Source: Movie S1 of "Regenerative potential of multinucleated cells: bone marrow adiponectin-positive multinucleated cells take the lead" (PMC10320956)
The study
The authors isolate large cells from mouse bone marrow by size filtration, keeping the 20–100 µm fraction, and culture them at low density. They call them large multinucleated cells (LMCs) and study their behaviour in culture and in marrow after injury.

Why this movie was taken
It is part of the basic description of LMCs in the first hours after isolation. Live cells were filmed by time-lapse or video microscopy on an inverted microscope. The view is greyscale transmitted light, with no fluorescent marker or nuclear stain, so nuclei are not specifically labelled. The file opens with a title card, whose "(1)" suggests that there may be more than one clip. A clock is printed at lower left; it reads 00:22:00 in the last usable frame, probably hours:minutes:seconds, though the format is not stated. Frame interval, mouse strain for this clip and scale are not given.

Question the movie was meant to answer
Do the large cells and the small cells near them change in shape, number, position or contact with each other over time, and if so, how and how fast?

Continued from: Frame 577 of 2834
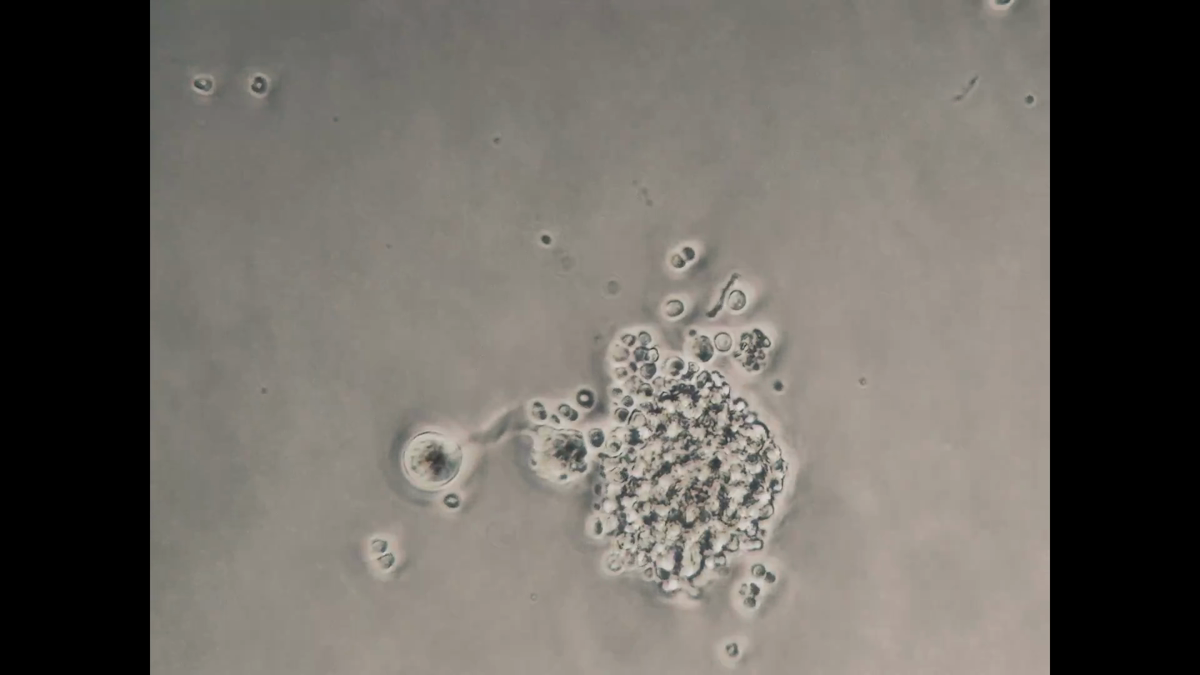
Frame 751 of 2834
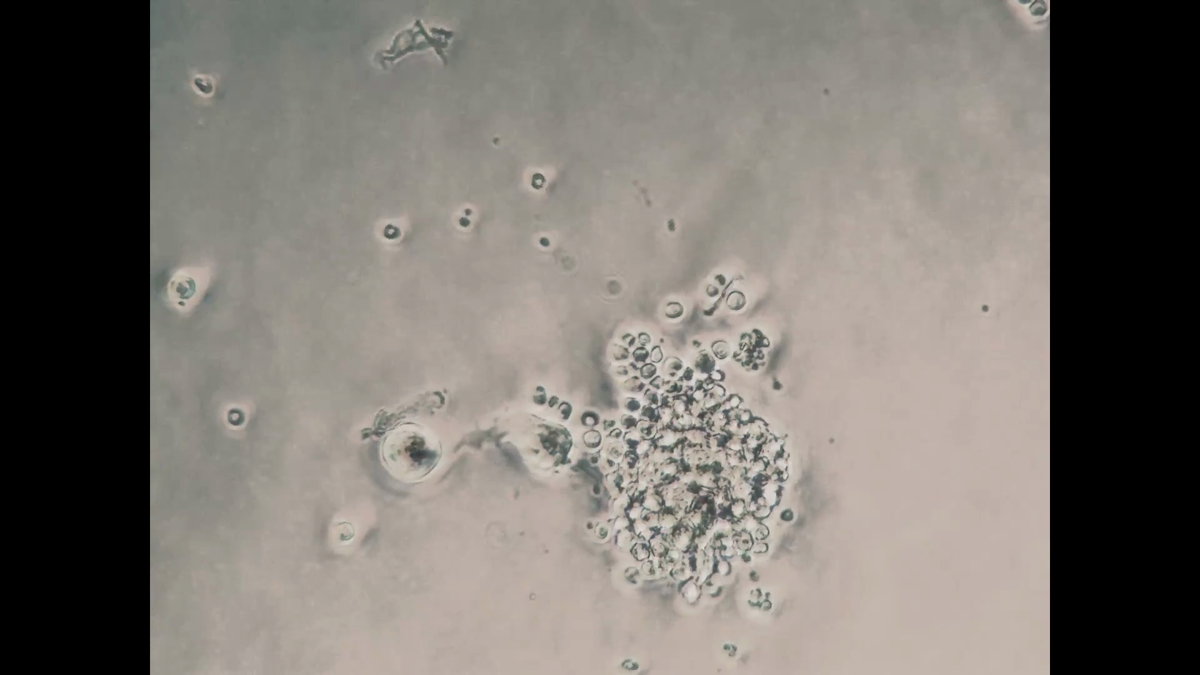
The two large cells now both move outward, and the second is pulling out of the mass. Against attached small cells that stay put, the first creeps by just over a third of its diameter and the second by about a quarter, between the clock's 25- and 30-minute readings and just either side of them. They travel together only loosely: the gap between them widens a little, and the strand stays kinked, so simple towing is unproven; a shared push from the mass, or parallel motility, would also fit.

A gap opens behind the second cell, with small round cells and a few dark strands still in it. The separation passes through these separate bodies rather than one narrowing neck, which favours detachment from an aggregate.

The small body beneath the first cell is carried off in the current, faster as it clears the cell. A drifting pair lodges among the attached cells above the mass, and a passing fragment comes to overlap the rim of the first large cell. Contacts are being lost and made without visible division.

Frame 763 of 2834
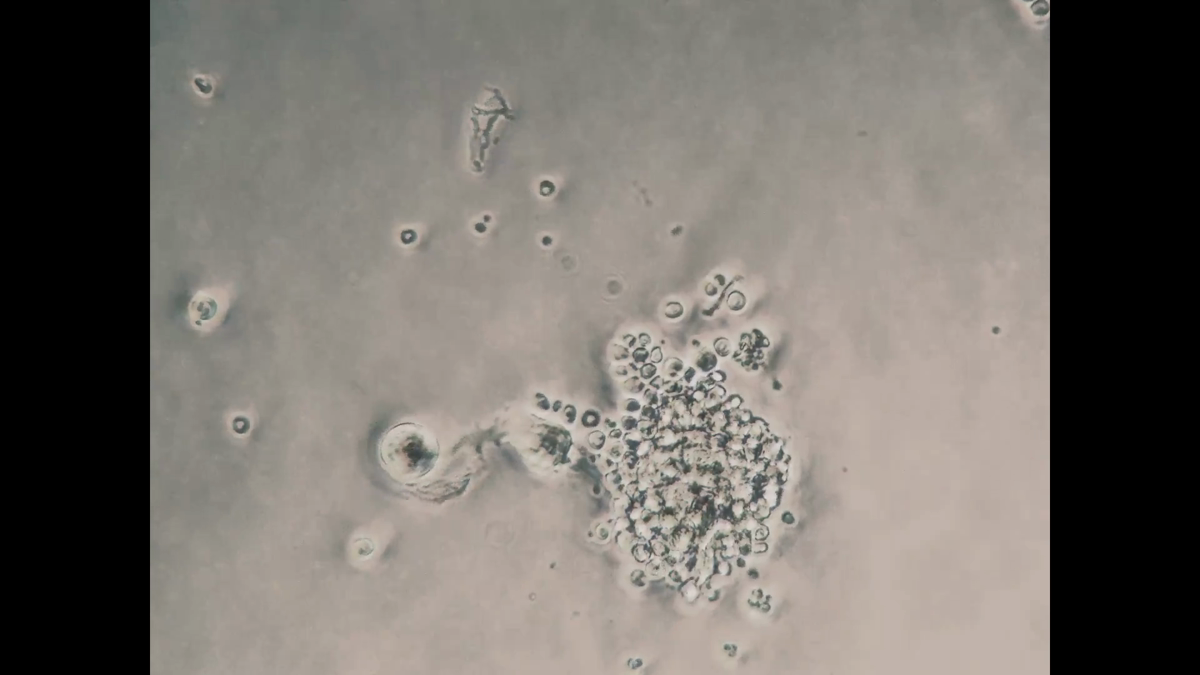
The first large cell holds its place while the ragged fragment slips past it, so their meeting was overlap or very brief contact rather than stable adhesion. The fragment is partly hidden as it crosses the cell, then emerges beyond its lower rim and lies along the strand to the second large cell. It probably passed above or below the cell at another depth. The cell's smooth edge and granular centre do not deform, so the new trailing material is arriving debris, not an extension or bud. It may snag on the strand, but overlap alone would look the same and now obscures where the strand meets the cell.

Loose cells and a turning fragment continue toward the mass at different speeds, as expected if they ride at different heights in moving medium. The bead-like cells above the second large cell slip slightly the same way, while both large cells stay essentially fixed. Anchorage or weight could explain that, and no division is visible.

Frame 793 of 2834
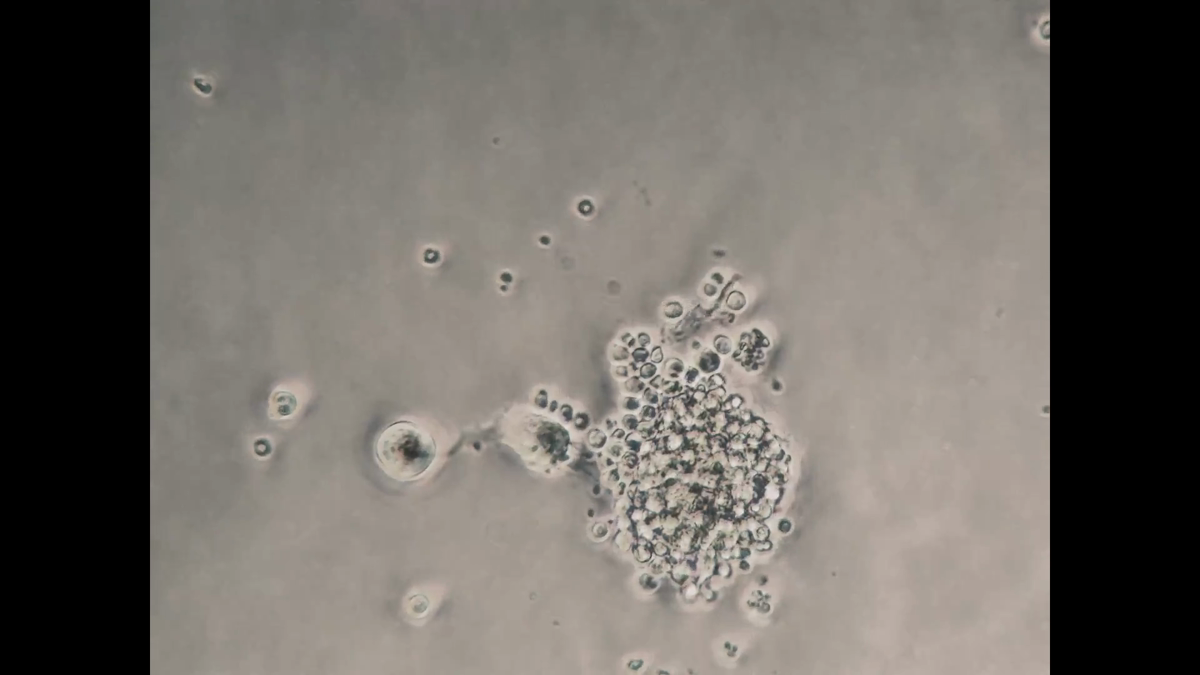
The two large cells stay linked and nearly still while the current clears debris from between them. The ragged fragment that lay along their strand slides free within the first few frames and is carried out of view past the lower side of the mass, so it did not snag. The strand is exposed again, still joining the two cells and bearing a small dark body. It survived the passage, so it has some strength or lay at another depth. The first large cell creeps outward by about a fifteenth of its diameter, its usual slow pace, with no bulge or neck.

A second fragment drifts past the small attached cells and arrives, blurred, among the cells capping the mass, where it may lodge or merely overlap them. Single cells and pairs drift the same way at different speeds, and the pairs do not split. The outermost bead-like cell beside the second large cell slips inward toward its row, so loose neighbours are still rearranging without visible division.

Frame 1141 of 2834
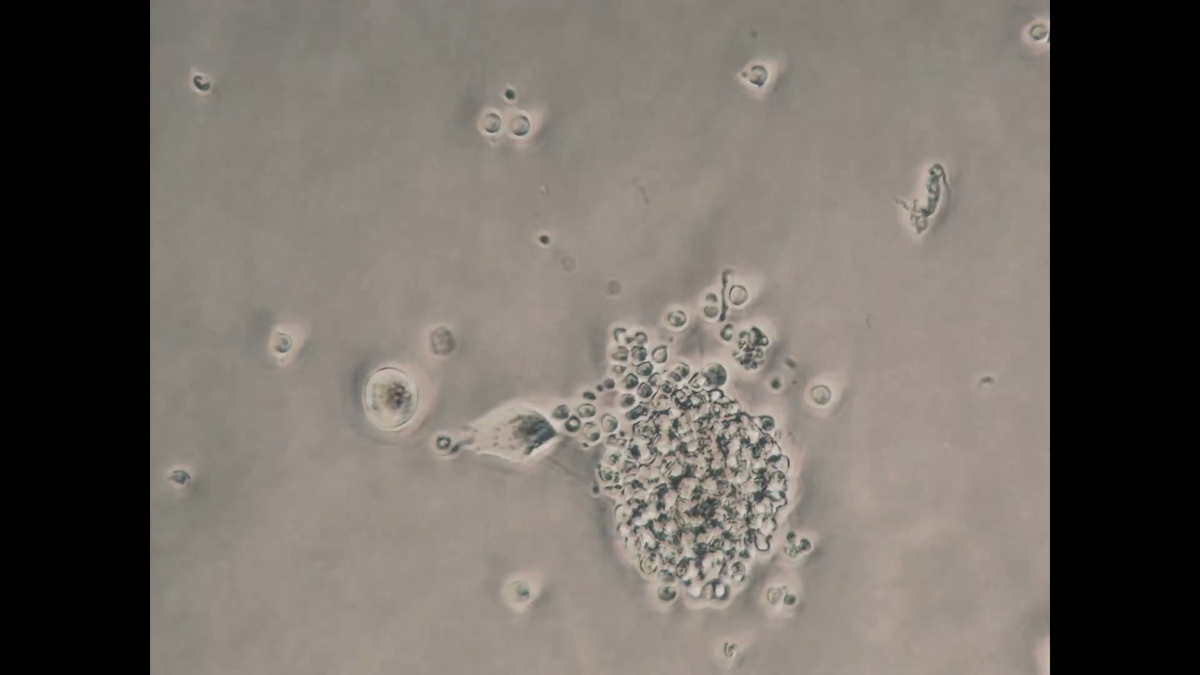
The first large cell comes free of its companion. By just before the 45-minute mark, a clear gap separates it from the strand, which stays with the second cell as a blunt trail. The link parts at one end with no neck seen closing, which fits failed adhesion or a broken tether; osteoclast fission in culture also ends when a thin link breaks, though over hours (PMC3349023), so a split begun before filming is not excluded. The freed cell then shifts sideways along the mass by most of its diameter, mainly late in the interval and against the drift of loose cells, so current alone does not explain it.

The arrowed small cell is not its bud: it drifts in from open medium, reaches the large cell's rim at about 45 minutes, slips part way round it, and has gone after a short unfilmed gap before the 50-minute reading. The blurred cell now near the rim is a different one, arriving from farther upstream.

The second large cell stretches into a teardrop as its thick connection to the mass thins to faint threads; it is probably under tension or spreading. A small ringed cell now at its outer tip probably drifted there, since a matching free cell hovered close by before the gap.

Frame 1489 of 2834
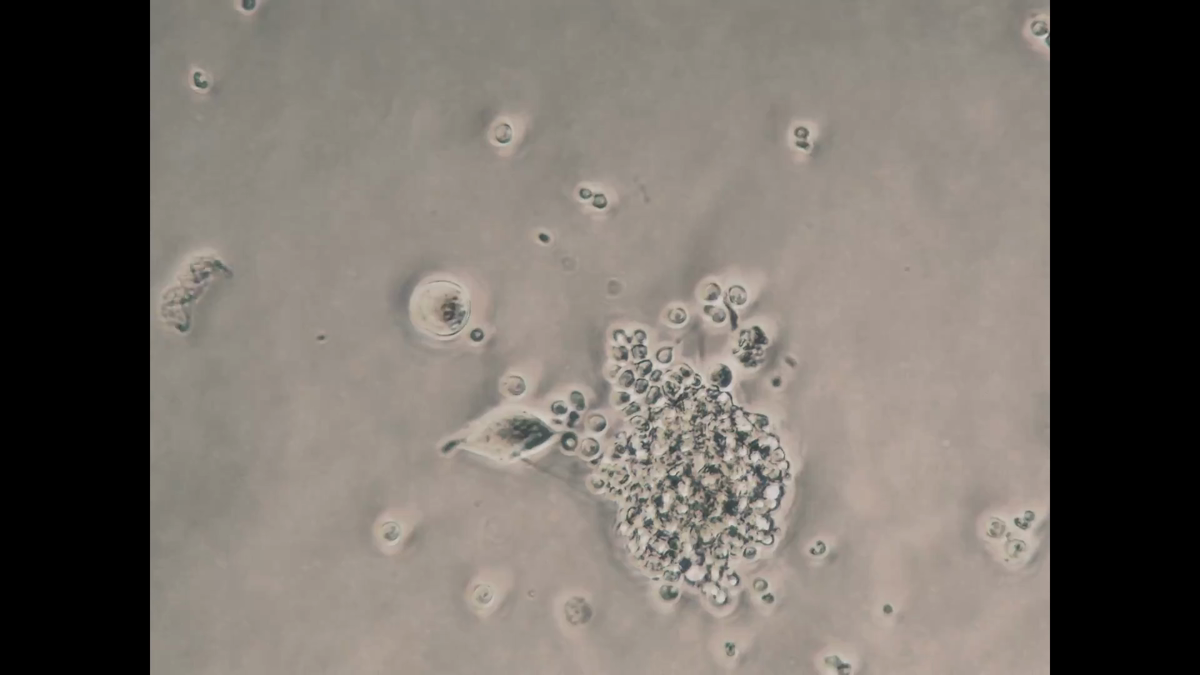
The freed large cell now moves independently of its former partner. It travels along the side of the mass by well over its own diameter, quickly before the 60-minute reading, then slows and curves back toward the mass. Its early path runs against the drift of loose cells, so flow and passive rolling do not easily explain it; weak motility or a local eddy could. It regains a round outline as its granules shift toward the mass side, which suggests it is also turning. The small cell at its rim is not a bud: it drifts in from open medium around 65 minutes and passes from one side of the large cell to the other. Another small arrival passes it and reaches the second large cell.

The second cell stays anchored, tapered at both ends, with a dark outer tip and faint threads to the mass, probably under tension or spreading. The small ringed cell at its tip lets go shortly before 60 minutes and drifts away, and the blurred cell slides past the same tip and moves on, so both behave as passing neighbours. Bead-like cells bunch at the inner end, showing that contacts there still rearrange without visible division.

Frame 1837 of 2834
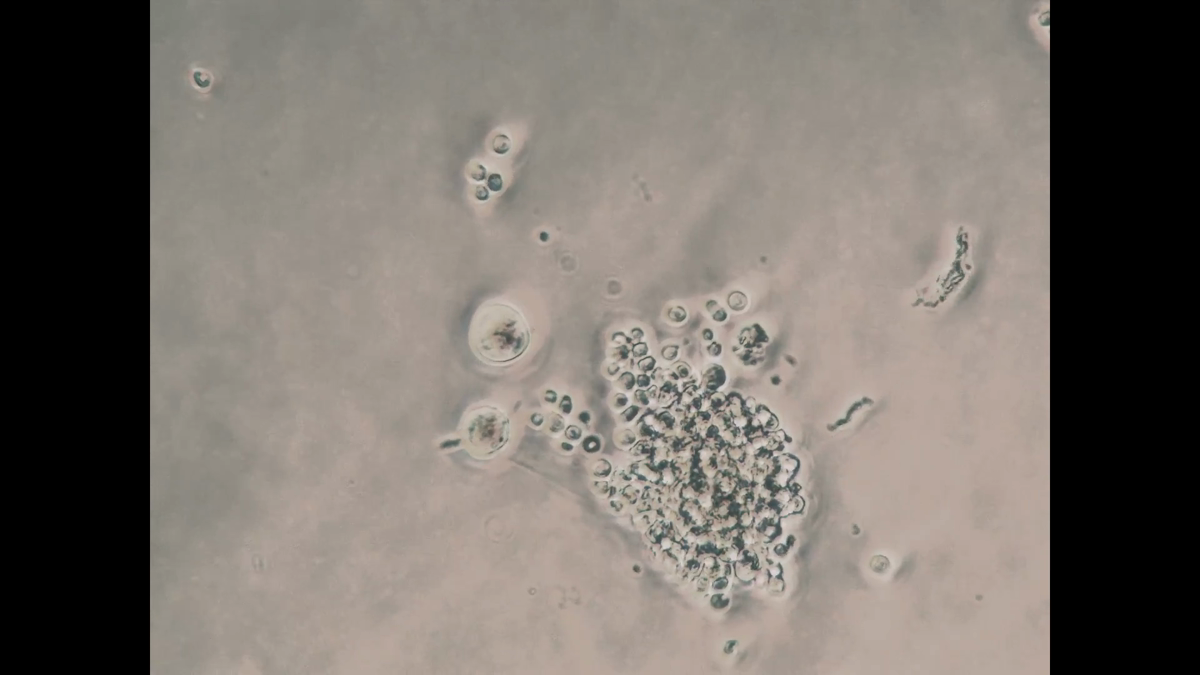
The second large cell contracts from a spindle to a sphere over about three minutes around the 80-minute reading, and its inner end comes off the bead-like cells. Shortening starts while a thin neck still reaches those cells; the neck lets go just after the reading appears. Contraction may therefore have pulled the contact apart, not merely followed its loss. The gradual pace suggests cortical actomyosin working against a viscous cell, probably, rather than an instant elastic snap. It was not disturbed immediately by the ragged fragment that earlier swept past its outer end. Its dark outer tip stays in place as a short rod while the body draws toward it and a gap opens on the mass side; faint threads toward the mass remain, and no daughter forms.

The freed large cell moves steadily about one diameter toward the mass, now broadly with the drift, by flow, rolling or motility. The arrowed small cell again comes from open medium, lingers at that cell's rim and travels on to the bead-like cells, so it is not a bud. Farther out, three arriving cells join a resident one, making a group of four by contact, not division; by the end of the interval the three have moved off together.

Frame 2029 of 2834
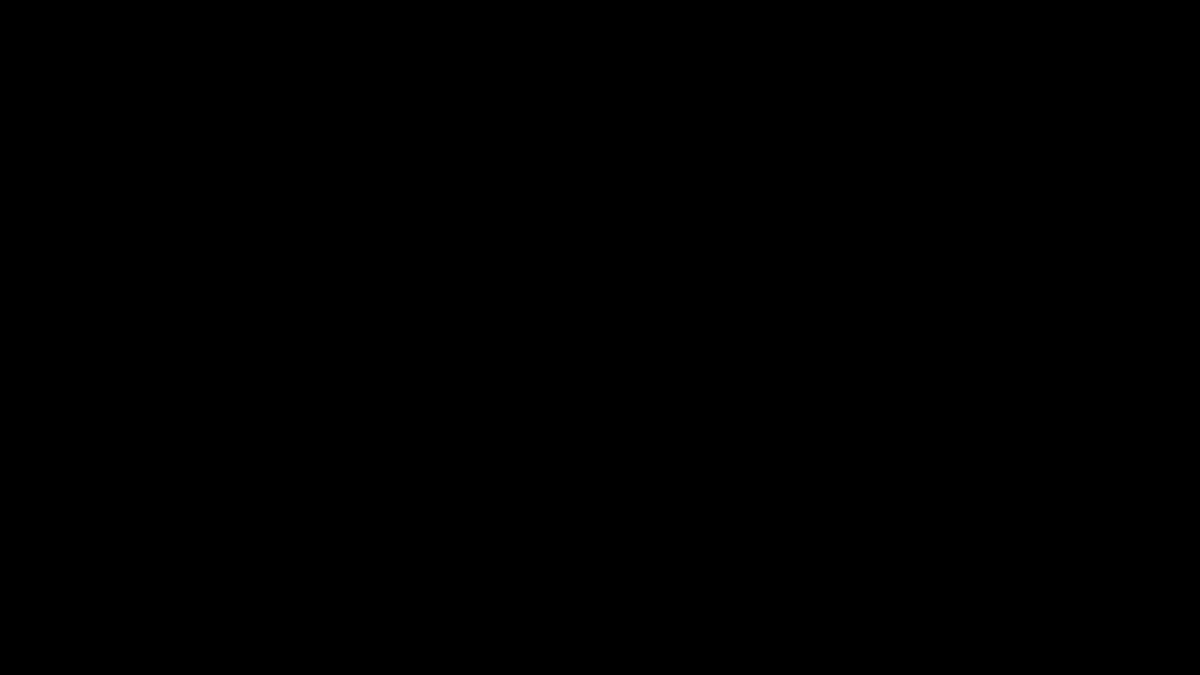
The two large cells come back together, so their separation was reversible. That does not settle their parentage: separated osteoclast bodies can also return to each other and even fuse (PMC3349023). The freed cell travels steadily along the mass, gaining a slightly oval outline, and meets the second cell's rim a few minutes after the 90-minute reading. Both borders and granular centres remain distinguishable, so this is contact or slight overlap, not visible fusion. The freed cell moves broadly with the drifting debris, so slow transport or rolling in the medium is probably enough, though motility is possible. The second cell stays rounded and keeps its outer rod, but as they touch it shifts toward the freed cell by about a quarter of its diameter, against the drift. Adhesion between them, or contraction of its own attachments, could draw it in.

The trio that left the resident cell comes to rest near the small bodies closer to the freed cell. The bead-like cells also open into smaller groups. Contacts form and break without visible budding. The view then goes black, leaving the pair's fate unknown.

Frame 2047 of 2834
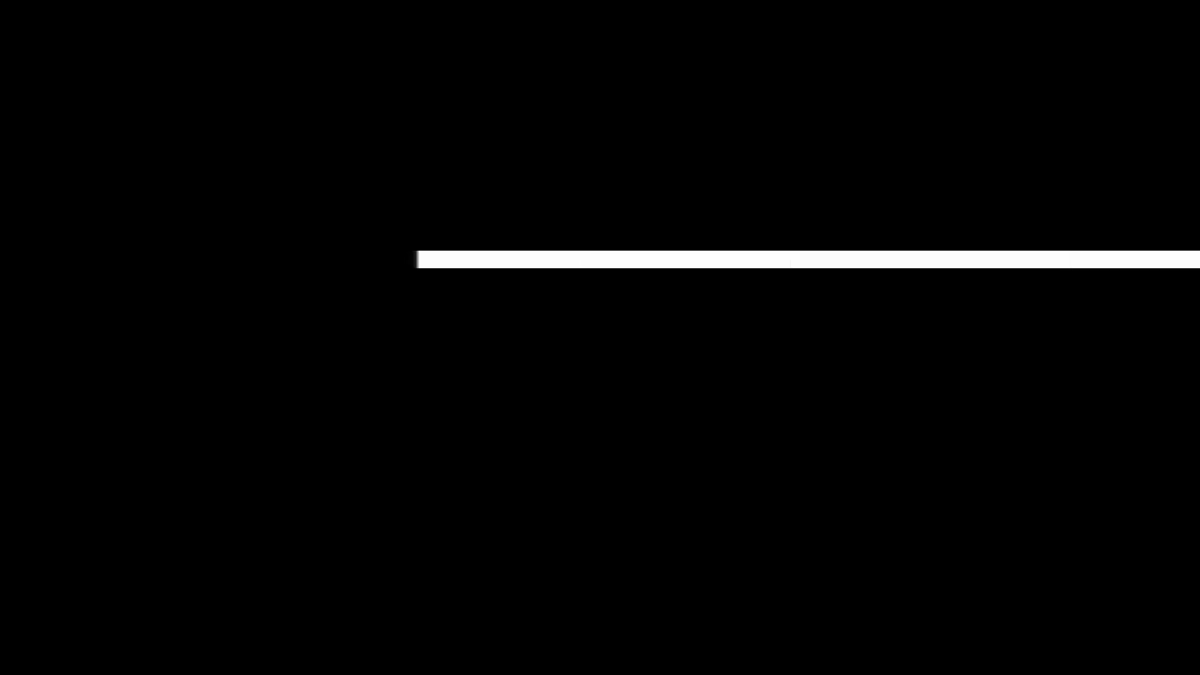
No marrow cells are in view, so this interval adds nothing about whether the two large cells stay in contact, separate again or fuse. A bar being drawn across the black screen looks like the start of another title card, and a second clip probably follows.

The first clip ends with reversible contact, a broken link and a contractile rounding, but no large cell was seen to produce a smaller one. If new footage appears, its cells should be treated as a separate sample unless the same arrangement is recognisable, and its clock may restart. The key test is again whether a small cell is continuous with a large one at the outset and then separates through a narrowing neck, or is already a distinct neighbour.

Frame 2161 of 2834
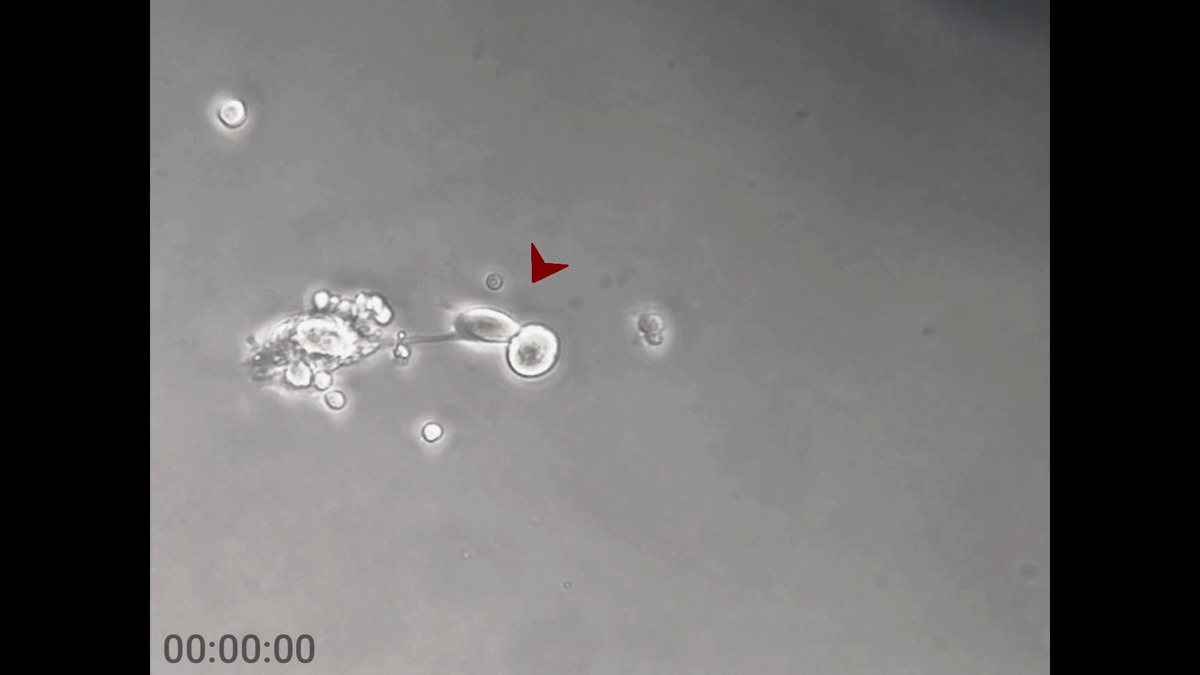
The second clip opens with two large marrow cells already touching beside a granular mass, so the key starting state is contact between distinct neighbours, not a bulge seen forming. One is spindle-shaped, with a thin process running from its inner end to small bodies beside the mass. The other is smooth and round with a granular centre, and it abuts the spindle's outer end. The round cell's strong halo suggests a tall, loosely attached body, whereas the duller spindle is probably flatter, or held stretched by its tail. Small round cells cap the mass on two sides.

The contact could be simple adhesion, a late stage of separation, or continuity too narrow to resolve. The layout recalls the first clip's mass and pair, so this may be the same group later, but the clock restarts at zero and identity is unproven. With one view of the cells, no movement can be judged. Whether the contact narrows, slides or peels will be informative.

